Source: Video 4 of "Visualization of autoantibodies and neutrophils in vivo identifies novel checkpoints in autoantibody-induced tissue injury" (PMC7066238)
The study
The authors use a mouse model of epidermolysis bullosa acquisita, a blistering skin disease caused by antibodies to type VII collagen (COL7) at the dermal-epidermal junction. They inject fluorescent rabbit IgG and image the ear skin of living, anaesthetised mice by multiphoton microscopy.

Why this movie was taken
It is one of a set (Videos 2-5) following myeloid cells in the ear skin of LysM-eGFP mice. Bright eGFP cells (green) are mostly neutrophils, though monocytes cannot be excluded. Blue is probably the collagen second harmonic signal and red probably DyLight594-labelled IgG; the colours are not stated for this file, hair shafts can also autofluoresce, and the cyan spots are not explained. Unsure: whether this mouse received anti-COL7 or control normal rabbit IgG, whether the ear was mechanically irritated, and the day after injection. Single panel, 3D view of a z-stack (stated stack size 250 × 250 × 90 µm). Scale bar 50 µm; 30 frames, printed clock 0:00 to 14:30 min, about 30 s apart. The colour bar at lower right is labelled Time.

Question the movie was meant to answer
How do eGFP-positive cells in the skin behave over time, and where are they relative to the IgG signal?

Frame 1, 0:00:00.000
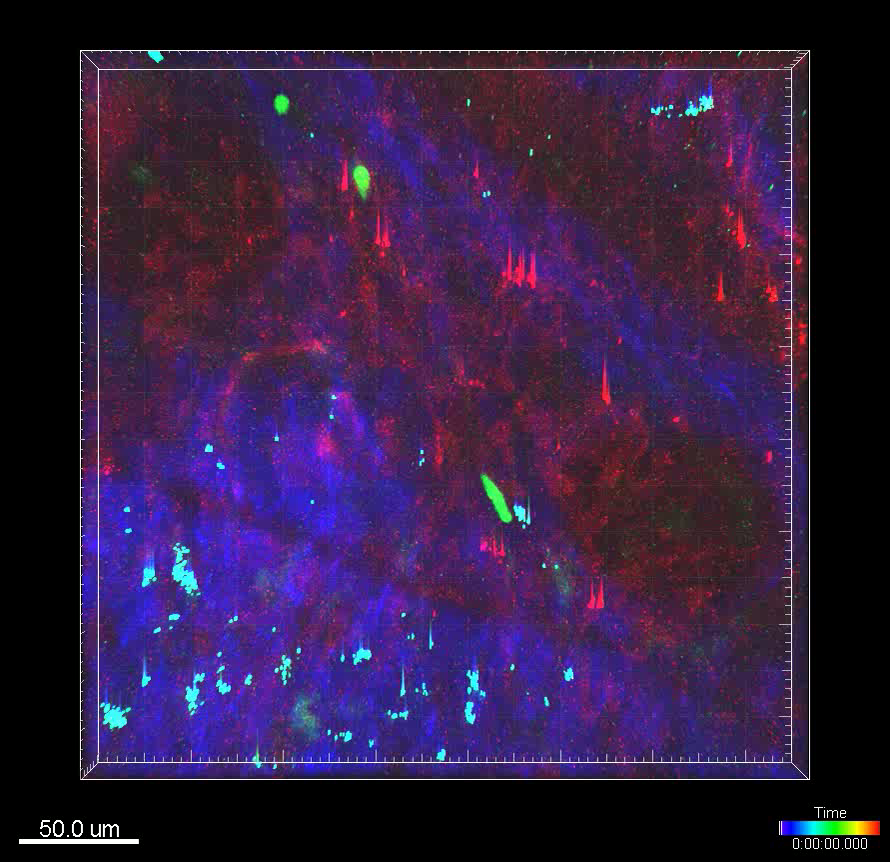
The ear dermis of this mouse is a collagen-rich connective tissue beneath the epidermis, and COL7 anchoring fibrils tie the two together. In the disease model, anti-COL7 IgG binds at this junction, and neutrophils leave the blood, engage the immune complexes through Fc receptors and release oxidants and proteases that split the skin. The movie asks whether eGFP-positive myeloid cells, mostly neutrophils, search the tissue, stop or gather near IgG. Which IgG this mouse received is not stated, so IgG here cannot be assumed to be bound autoantibody.

At the start, the skin is only sparsely populated: three bright eGFP cells lie well apart, without a cluster. One is compact and round, about 7 µm across; one is teardrop-shaped; and the third is stretched to roughly 20 µm. The two elongated shapes suggest polarized, crawling cells, though the longest could also be squeezed inside a capillary; one frame cannot show movement. Fainter, blurred eGFP patches may be deeper or weakly expressing cells.

The probable IgG signal is diffuse and granular, with a faint arc that may outline a hair follicle. The cells share its territory, but overlap in this projected volume does not prove contact. The sharp spikes and unexplained speckle clusters should not be counted as cells.

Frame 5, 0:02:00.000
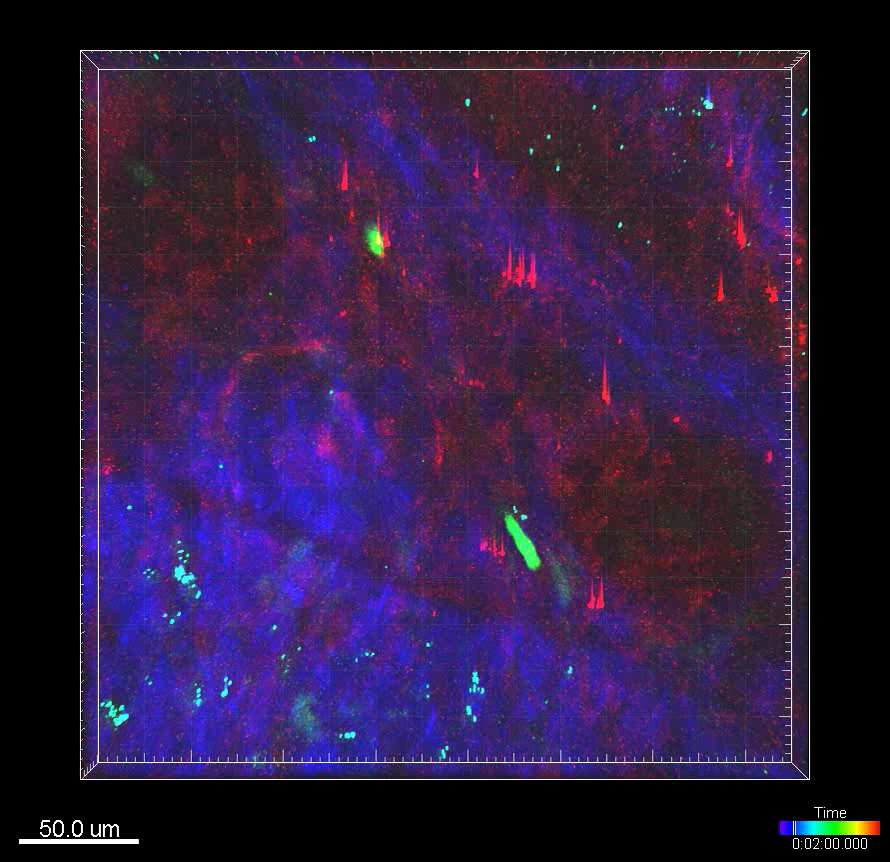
Two of the eGFP-positive cells are actively migrating: each nets roughly 21-26 µm in 2 min, about 10-13 µm/min, while the collagen and IgG patterns stay put, so this is not tissue drift. That is somewhat faster than the median of about 8 µm/min for LysM-eGFP neutrophils in infected mouse footpad (PMC2645696). The teardrop-shaped cell advances steadily, stretching at 1:00 and compacting again, as expected from cycles of front protrusion and rear contraction driven by actin and myosin. The longest cell glides along its own axis until 1:30, then slips back about 7 µm on the same line. This suggests a narrow track, either a collagen-lined gap or a capillary lumen.

The compact cell is gone at 0:30; at the same site an elongated cell about 19 µm long appears at 1:00, a faint round one at 1:30, and none at 2:00. These are probably different cells passing in blood flow, though one cell moving in and out of the imaged volume is possible.

The teardrop cell now overlaps bright IgG-channel spikes without having stopped, so neither contact nor IgG uptake can be inferred.

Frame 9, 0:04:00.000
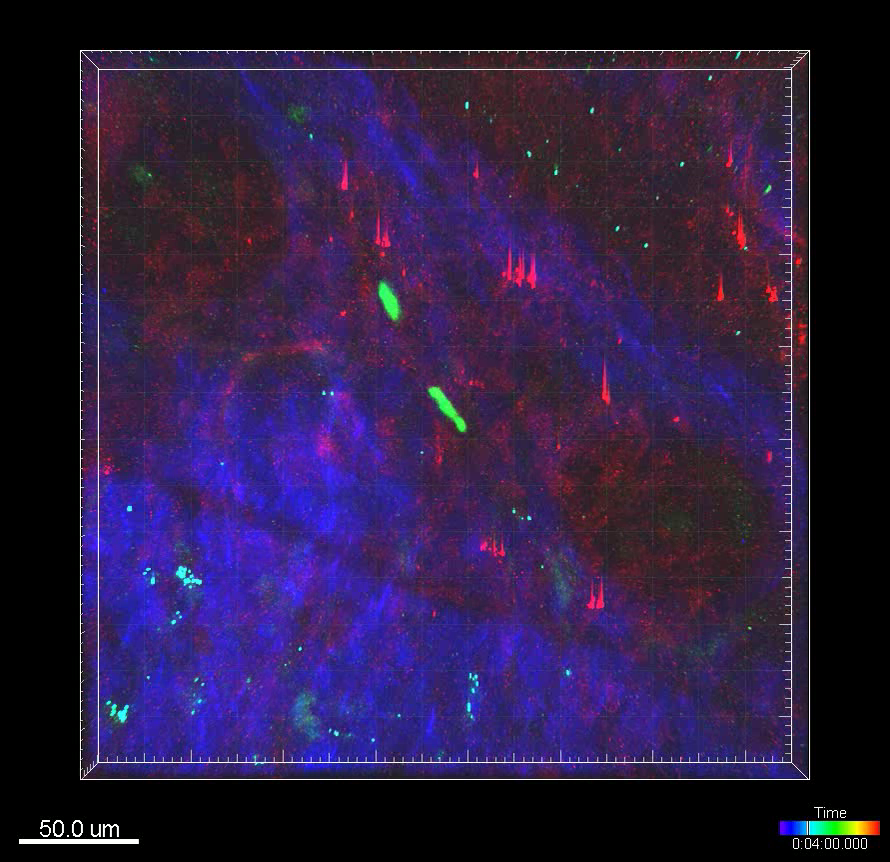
The two eGFP-positive cells are now converging. The long cell covers about 64 µm in 2 min, peaking near 40 µm/min between 3:00 and 3:30. That is fast for neutrophils crawling through collagen elsewhere, but far slower than free blood flow. It lengthens to almost 30 µm by 3:00 and shortens to about 22 µm by 4:00, as if the rear catches up after the front extends. Its tight alignment with its path strengthens the idea of a narrow track, probably a capillary or a matrix gap, though no wall is visible.

The teardrop cell moves the opposite way at about 13 µm/min, narrowing their centre-to-centre gap from roughly 140 to 50 µm. They may share a path or a chemical cue, but two cells are not a swarm. The teardrop cell leaves the IgG-channel spikes in place, so their overlap brought neither arrest nor visible uptake.

Where the compact cell was first seen, eGFP signal appears again: a faint body lies just to one side at 2:30, an elongated one spans the site at 3:00, and only a dim patch remains by 3:30-4:00. Repeated brief appearances along the same short line fit cells passing through a small vessel, or one cell moving in and out of the imaged depth.

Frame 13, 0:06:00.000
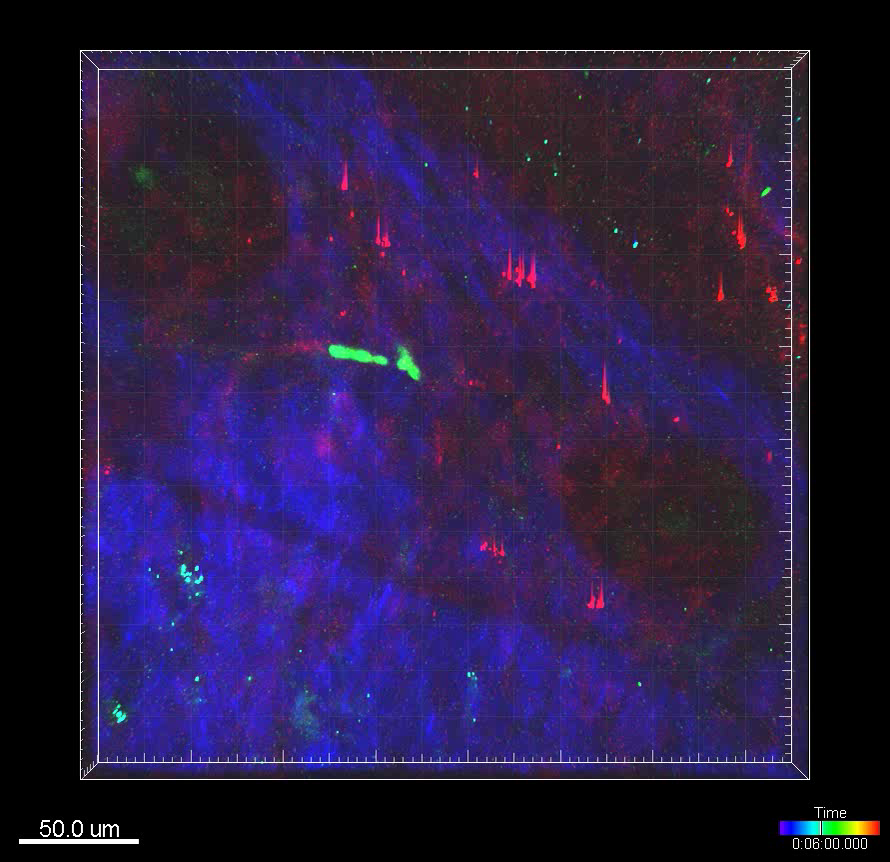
The two eGFP-positive cells meet, steer past each other and separate, so their convergence was not the start of a cluster. Their ends overlap at 5:00, when the long cell's front is split into two short lobes; by 5:30 it has turned about 45° and its rear still bends along the old direction. Neutrophils elsewhere often extend competing actin-rich protrusions at a choice point and retract the loser, which probably happens here. The long cell still covers about 45 µm in 2 min.

The teardrop cell keeps to about 13 µm/min, becomes irregular, and by 6:00 points into the route the long cell just left. This favours a shared, branching path, either matrix gaps or capillaries. Opposite travel along it argues for active crawling rather than passive flow. True contact is unproven, since the cells could cross at different depths.

The long cell's front now reaches the faint IgG arc around the presumed follicle, without yet stopping. The diffuse eGFP patch beside the other presumed follicle fades by 5:30, perhaps leaving the imaged depth.

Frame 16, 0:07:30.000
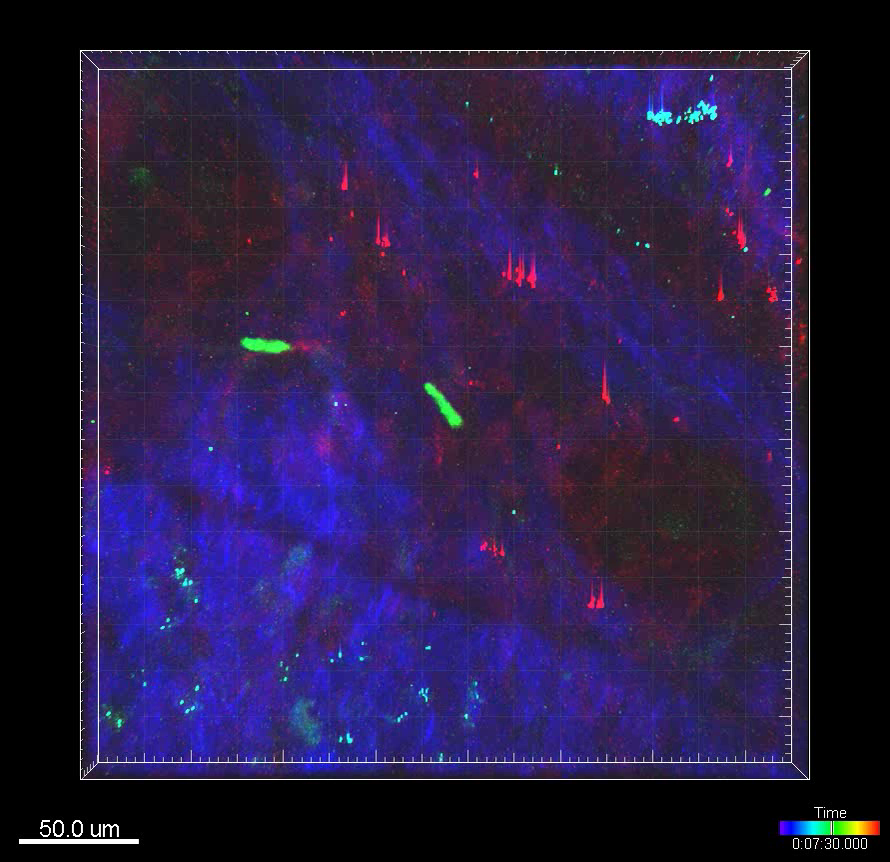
The two eGFP-positive cells keep crawling apart, and the teardrop cell now repeats what the long cell did before it. It enters the diagonal stretch the long cell vacated and changes from an irregular body of about 15 µm to a straight rod of about 22 µm, at 13-17 µm/min. Since both cells became rods on the same stretch, the surroundings probably shape them, which strengthens the case for a narrow shared track.

The long cell, having turned, speeds up from about 20 to 29 µm/min and shortens to about 20 µm. It runs along the faint IgG arc, which reappears behind it unchanged, so it neither pauses there nor visibly takes up IgG. The arc is the brightest part of an incomplete IgG ring roughly 80-90 µm across with a brighter core, which fits the outline of a hair follicle better than a capillary. The cell could therefore be skirting the follicle sheath, although the projection cannot show whether it lies at the same depth.

The speckle cluster that appears suddenly at 7:30, as nearby collagen signal shifts, is not evidence of cell arrival.

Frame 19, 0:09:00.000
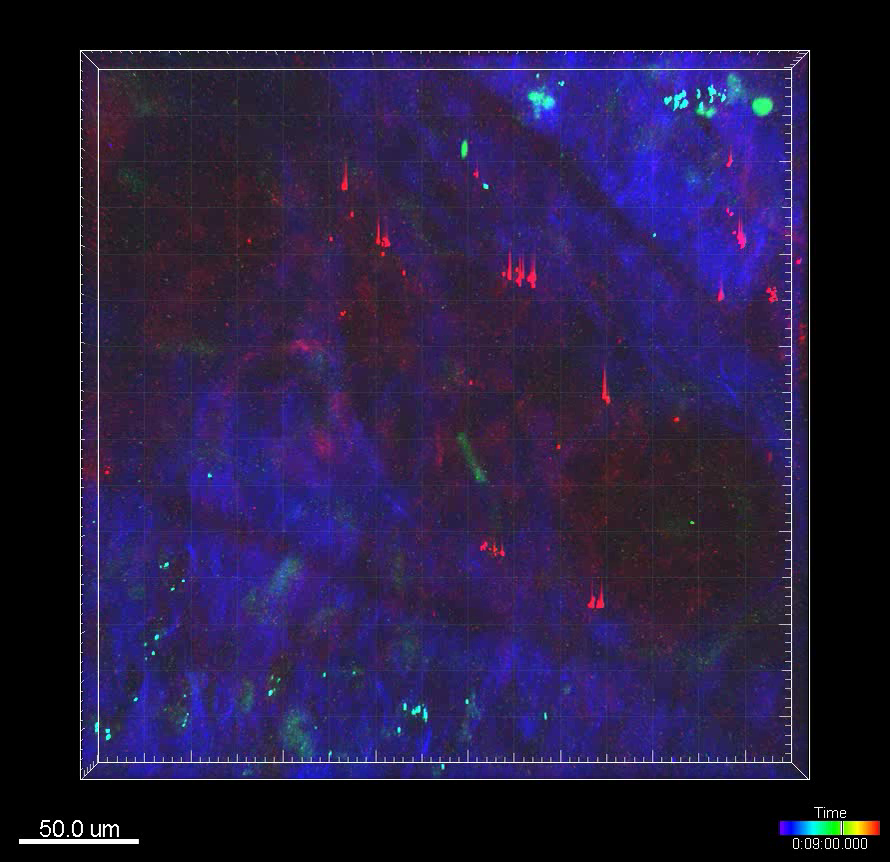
Both tracked eGFP-positive cells keep crawling apart while fading from view. The teardrop cell slows to about 10 µm/min and shortens to 17-18 µm by 8:30, then stretches to about 23 µm and surges at nearly 30 µm/min by 9:00, a stop-and-go stride that suggests a new front extension after the rear has caught up. The long cell dims sharply by 8:00, yet its faint outline advances at about 22 µm/min until 8:30, after which it is too faint to follow. Continued movement argues against death or arrest. The tissue itself is also moving: collagen strengthens at the far corner and slides outward by about 4 µm, while collagen at the opposite corner shifts the other way. The cells need not both have dived deeper.

Other eGFP-positive cells appear. A blurred round one at 8:30 lies within a few micrometres of the site of the earlier brief cells and is gone by 9:00, again consistent with passage through a vessel. Another, about 8 µm across, brightens at the far corner. Neither is yet recruitment.

The whole IgG pattern, diffuse signal and arc as well as spikes, stays in place while the collagen slides. It therefore does not follow the tissue as cells and collagen do, perhaps because it was recorded separately; in related work IgG and eGFP were excited at different wavelengths (PMC9606225). Cell positions relative to IgG are less reliable from here.

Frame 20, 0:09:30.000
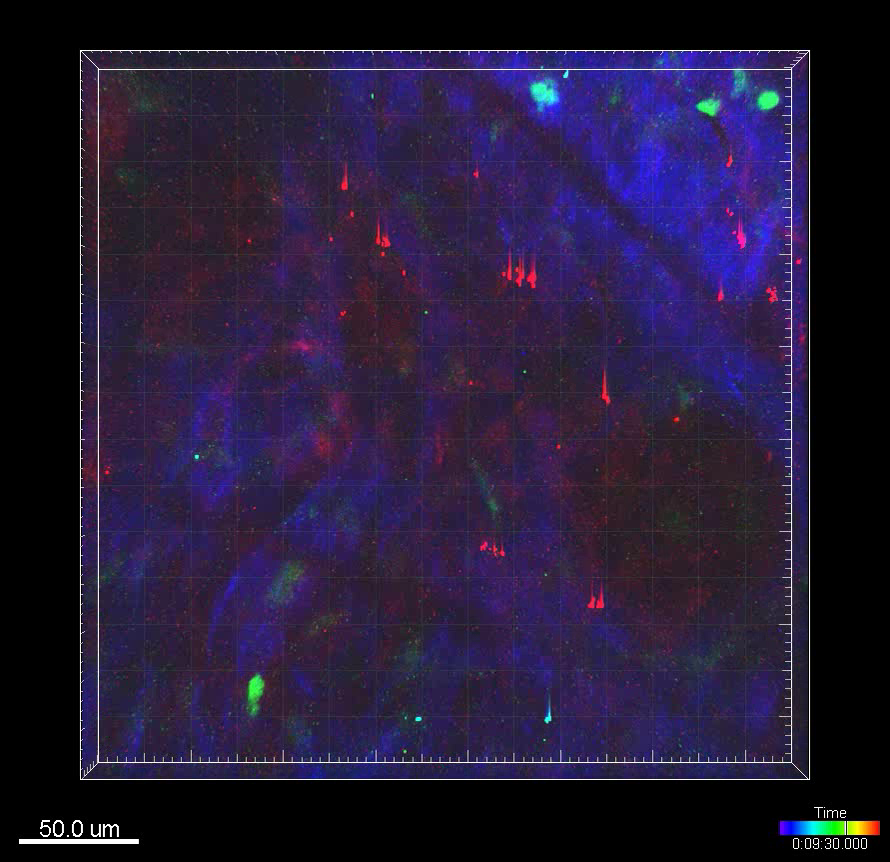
More eGFP-positive cells are now resolved at opposite edges of the tissue, but this cannot yet be called recruitment. One about 16 µm long, with a broad body and a small lobe at one end, stands out sharply within a few micrometres of a blurred patch seen 30 s earlier. A second compact cell becomes distinct near the round cell in the far corner, again over a faint patch. Both were probably already in the skin: the collagen changes again, dimming around the new elongated cell and revealing a curved fibre, so the imaged depth has likely shifted. The lobed shape suggests a polarized cell, though its movement is untested.

The teardrop cell continues along its diagonal and stretches to about 25 µm, its front advancing roughly 15 µm while it fades further, so it has not stopped. The round corner cell shifts about 3 µm, matching the collagen around it in distance and direction, so it is carried by the tissue rather than crawling.

A small oval eGFP object disappears, and most speckles in the densest collagen vanish together, supporting their exclusion as cells.

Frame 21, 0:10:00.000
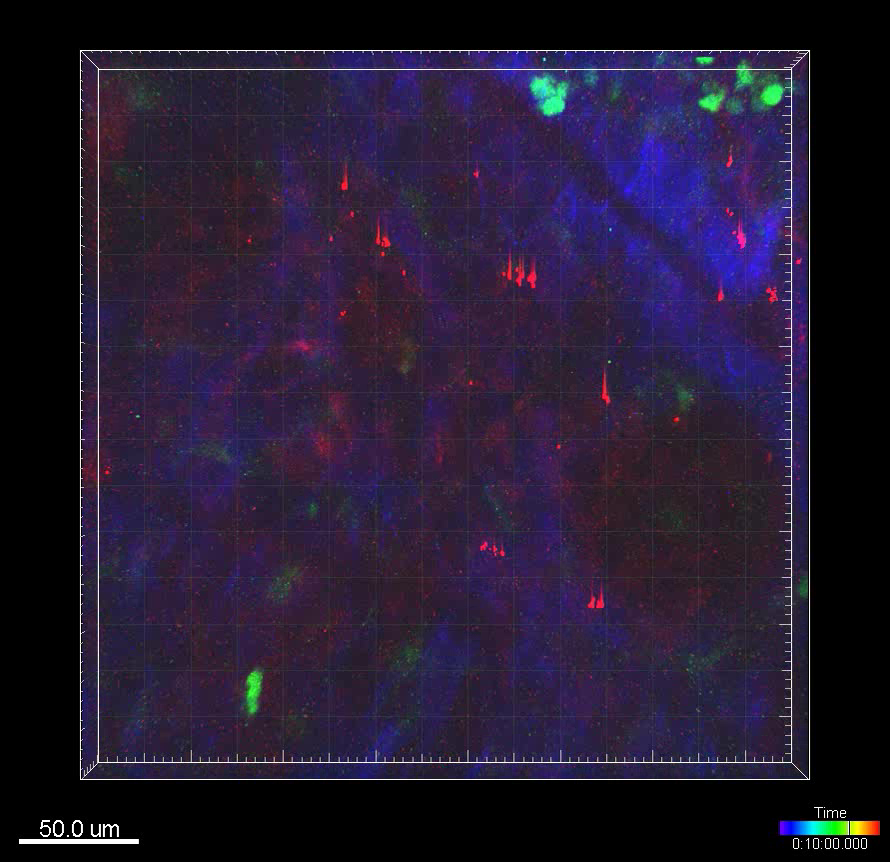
More eGFP-channel bodies come into view in the far corner, but this looks like tissue moving through the imaged depth rather than cells swarming. The round cell and its compact neighbour shift 2-3 µm the same way as the nearby collagen, so both are being carried. The faint patch between them sharpens, and two more bodies appear around it.

Further along that edge, one bright mass resolves into a knot of rounded lobes about 16 µm across. It could be several clustered leukocytes, but its mixed-channel signal also fits autofluorescent cells, such as sebocytes of a hair-follicle gland.

The newly resolved elongated cell loses its lobed outline and becomes a slimmer rod of about 19 µm with almost no net travel, so it is reshaping or reoriented, not yet clearly migrating. The teardrop cell is now too faint to track.

The IgG pattern, spikes and diffuse signal alike, still stays fixed while cells and collagen shift together. A cell's overlap with IgG at this stage therefore cannot be read as meeting it.

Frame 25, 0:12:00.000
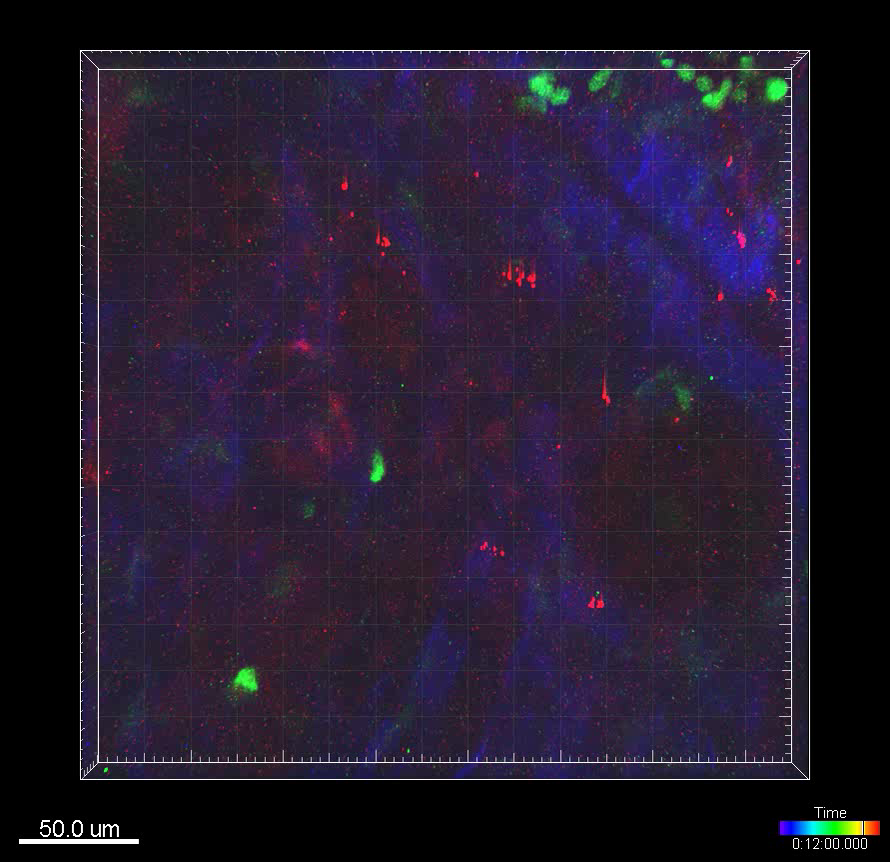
Another eGFP-positive cell begins crawling through the middle of the tissue. A faint patch barely moves until 10:30, then shifts about 20 µm by 11:00; a brightening elongated cell continues that line at roughly 20-25 µm/min, reaching about 13 µm long at 12:00. It is probably one cell rising into the imaged depth, perhaps one of the earlier crawlers. It passes diffuse IgG signal without stopping, although the IgG pattern may no longer match the tissue beneath it.

The cell resolved at 9:30 does the opposite: its rod retracts after 10:30 into a broad body about 10 µm across, with only 6 µm net displacement. This looks like lost polarity, as in a pause or turn, though tilting in depth could also shorten it.

At the far edge, single bodies flash up at 11:00 and, beside the knot, at 11:30; by 12:00 several compact bodies appear abruptly, some in a bead-like row. Collagen has been still since 10:30, and the round cell and its neighbour hold their places, so tissue shift does not explain these arrivals. They are probably cells in transit. The knot's eGFP signal now dominates as its collagen-channel signal falls with the surrounding collagen, so my sebocyte suggestion weakens in favour of clustered leukocytes. Recruitment remains unproven.

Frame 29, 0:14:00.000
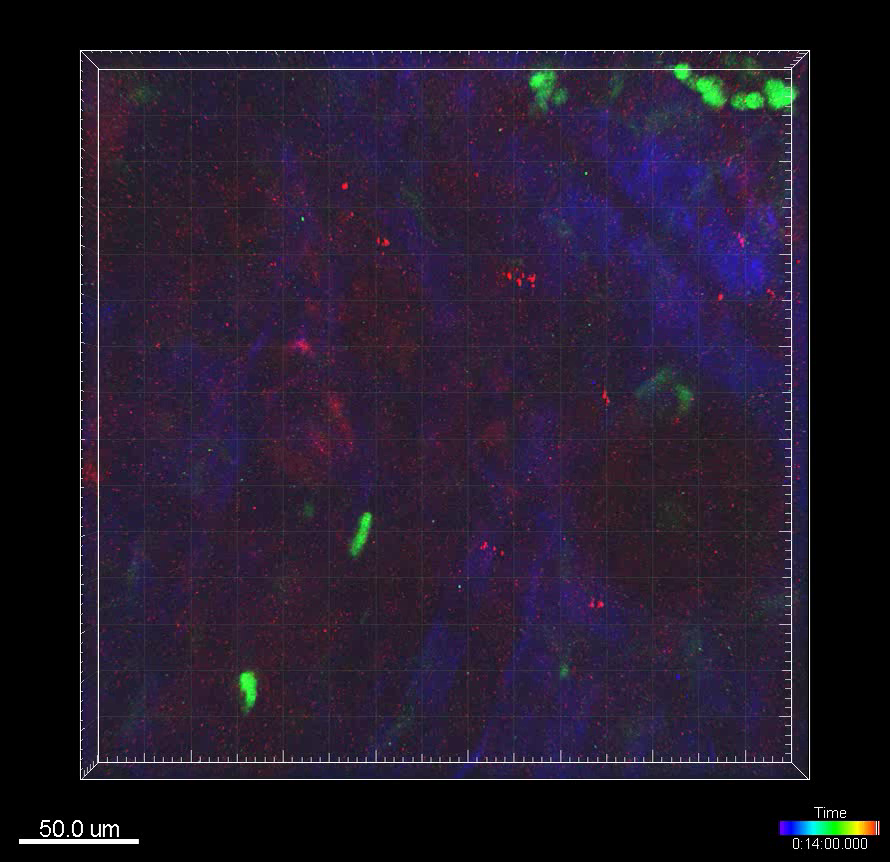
The central eGFP-positive cell keeps crawling along its line, covering about 27 µm in 2 min. It stretches from 13 to about 22 µm by 13:00, slows from up to 20 to about 9 µm/min, then shortens to 18 µm while still advancing, consistent with its rear catching up. It moves away from the diffuse IgG patch, so nothing shows it being retained there.

The other cell repolarizes, confirming that its rounding was a pause. A thin protrusion at 12:30 becomes a curved body nearly 20 µm long, swings round by 13:30 and thickens again, with only about 4 µm net displacement. It is probably testing directions.

At the far edge, the transient bodies clear by 13:00, leaving the round cell and its compact neighbour in their old places; others return at 13:30 and form an arched chain by 14:00. Beside the knot a cell about 23 µm long is seen only at 12:30 and a compact one only at 13:30. Collagen stays still throughout, so the cells themselves must be moving. Repeated passage or brief adhesion within a venule would fit, but no wall is visible and accumulation is unproven.

